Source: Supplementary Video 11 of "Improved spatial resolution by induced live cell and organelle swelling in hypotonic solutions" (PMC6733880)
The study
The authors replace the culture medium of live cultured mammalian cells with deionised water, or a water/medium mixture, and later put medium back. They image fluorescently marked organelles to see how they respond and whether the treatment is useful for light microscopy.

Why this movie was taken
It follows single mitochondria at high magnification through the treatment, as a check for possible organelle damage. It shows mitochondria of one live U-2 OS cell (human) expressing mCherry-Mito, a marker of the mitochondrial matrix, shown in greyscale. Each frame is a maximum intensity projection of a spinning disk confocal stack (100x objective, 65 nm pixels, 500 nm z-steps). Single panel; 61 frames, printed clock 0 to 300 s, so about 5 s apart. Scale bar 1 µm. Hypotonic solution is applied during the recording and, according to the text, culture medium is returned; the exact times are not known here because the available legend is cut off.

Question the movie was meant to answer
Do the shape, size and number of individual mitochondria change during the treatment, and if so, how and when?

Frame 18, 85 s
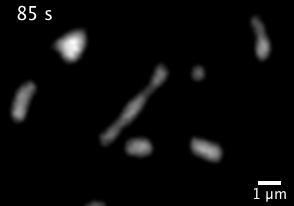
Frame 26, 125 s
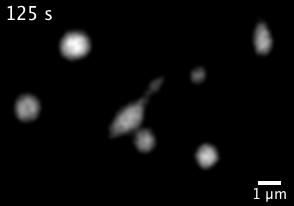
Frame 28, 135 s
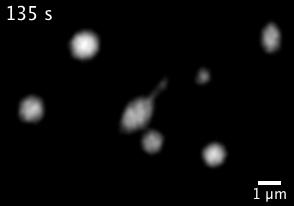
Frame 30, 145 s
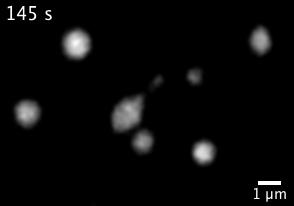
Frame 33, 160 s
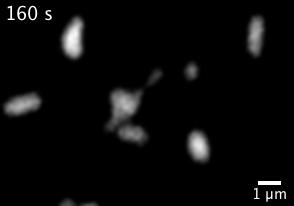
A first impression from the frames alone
One lobe drains into the other through a neck that nearly vanishes and returns several times without proven division. Seen: a neck forms by 60 s, almost loses its signal near 105–110 s, returns by 120–125 s, is lost at 145–150 s and is faintly bridged again from 160 s. Meanwhile the smaller lobe empties and the body widens. Established: in a tube under tension a narrower lobe has higher pressure, so its contents can drain into a larger one. Inference: this is tension-driven pearling followed by coarsening, with scission withheld, instead of ordinary Drp1 division. The other mitochondria of 2–4 µm mostly rounded as one unit, so a length threshold for pearling is possible, but one case cannot show it.

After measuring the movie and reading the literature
A swollen mitochondrion's small end empties into its large
In one of about seven mitochondria followed while a cell swelled in water, one end lost most of its marked contents while the rest gained a matching amount across a flickering thin neck, and the emptied end brightened again when normal medium returned.

The decisive tests, photoactivation, summed z-stacks, Drp1 depletion and an outer-membrane marker on this mitochondrion, cannot be run on this movie. What follows concerns one of about seven mitochondria in one U-2 OS cell.

When water replaces medium, most of these mitochondria shorten and round as one unit. The longest forms a neck by 55 s between a small upper lobe and a long body. Over the next 80 s the lobe fades while the body fattens. Did the contents move, or did the lobe only dim?

The movie was corrected for bleaching, so each signal was divided by that of the other large mitochondria. The lobe fell from 0.114 to 0.017. The body, measured with a neighbour it touches, rose from 0.491 to 0.583, and window averages of the total stayed near 0.60. The neighbour alone did not rise. An isolated small mitochondrion fell about 14%, against 85% for the lobe. The first reader's refutation, lobe loss without body gain, is not met. But single-frame totals range from 0.529 to 0.618, and maximum projections do not measure content exactly.

The flickering neck is real. It nears the display floor at 105-110 s, returns at 115-135 s and is lost again at 145-155 s. A smaller reopening at 80 s was missed. The last return, from 160 s, follows medium return at 150 s, so it is recovery. The lobe then brightened from 0.017 to 0.050 by 170 s, while the isolated mitochondrion, measurable only to 165 s, did not. This suggests refilling, but the total was not balanced in that period (0.534 to 0.641), so refocusing or brief scission with later fusion remains possible.

In Video 3, at four of four hand-picked bridges in one frame, matrix signal fell to 0-16% of bead level while outer-membrane signal stayed at 38-75%. A missing matrix bridge is therefore weak evidence of division. Draining could not be tested in the three other movies opened.

Small-into-large direction fits tension-driven pressure, but that cause is untested. Constriction of the inner compartment, known to be repetitive and reversible (PMC5472732), fits too. The proposed length threshold rests on one case, and shorter mitochondria also pass through dumbbell shapes.

The paper reports reversibility and no fragmentation. Fig. S7, the figure tied to this movie, profiles three other mitochondria, and no passage read describes this neck. Reversible pearling is known (PMC13627768); the primary papers it cites were not available to read. What is left is a quantitative, single-example case of one lobe emptying into its body.

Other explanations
1) Brightness correction or bleaching artefact (about 3%): affects all objects alike; lobe lost 85%, dot about 14%; neck-brightness correlation weak (0.34, p=0.13).
2) Lobe leaves the imaged z-range and returns (about 12%): would explain dimming and rebrightening, and the unbalanced refill fits it; it does not predict the matching body gain (window sums 0.605 to 0.600), though projection bias could mimic part of that.
3) Lasting or brief scission (about 12%): neck is at floor at 145-155 s. By then about 85% of lobe signal had gone, so a scission would concern only the residue; later contact or fusion within 15 s is not excluded.
4) Ca2+/K+-driven constriction of the inner compartment (CoMIC) instead of tension as the main driver (about 25%; compatible with matrix transfer): PMC5472732 reports repetitive reversible matrix constriction, often without outer-membrane change. A matrix-only marker cannot separate these.
5) Phototoxic pearling (about 5%): PMC11853634 shows reversible pearls under excitation of red dyes; here illumination continues after 150 s while mitochondria become tubular, so timing follows medium.
6) Contents gained by the touching neighbour instead (about 3%): that object segmented alone did not rise (0.26 to about 0.22).

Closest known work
NEAREST OPENED: PMC5472732 (passages): spontaneous, repetitive, reversible beads-on-a-string matrix constriction in neurons, 293T, HeLa and HepG2, potentiated by dominant-negative Drp1. Same: a matrix neck that comes and goes. Differs: not hypotonic; no net emptying of one lobe in the passages read. LEFT AS NEW: one lobe losing about 85% of its matrix signal with matching gain in the body under hypotonic swelling, in one mitochondrion.
PMC13627768 (passages): 2026 review of mitochondrial pearling; cites Sturm 2025 (tension-driven, Rayleigh-Plateau type) and Landoni 2026 (Ca2+-induced, reversible, independent of fission machinery); mentions beading under osmotic perturbation. Same mechanism class. No passage on merging or draining found with the words searched. Sturm and Landoni were not found in the searches and were not read, so either may show draining.
PMC5762872 (passages): uncoupled mitochondria shorten as a region balloons, without fission. Differs: CCCP; no neck or refill in the passages read.
PMC11853634 (passages): reversible phototoxic pearl-necklace. Differs in cause.
PMC12211560 (search opening only): model of sphere-tubule transitions.

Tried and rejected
The first watershed misplaced the lobe seed after frame 26; its lobe and body values from 27 on are discarded. A check lost a reference object in frames 10, 11 and 29 and is used only for tracking; a check replaces it. A drift script failed. No duplicate or spliced frames by frame difference. Brightness-driven neck flicker: not significant, rejected with the stated weak correlation. Mass balance during refilling was looked for and not found. Length threshold and scission at 145-155 s could not be tested. Draining in other movies could not be tested.

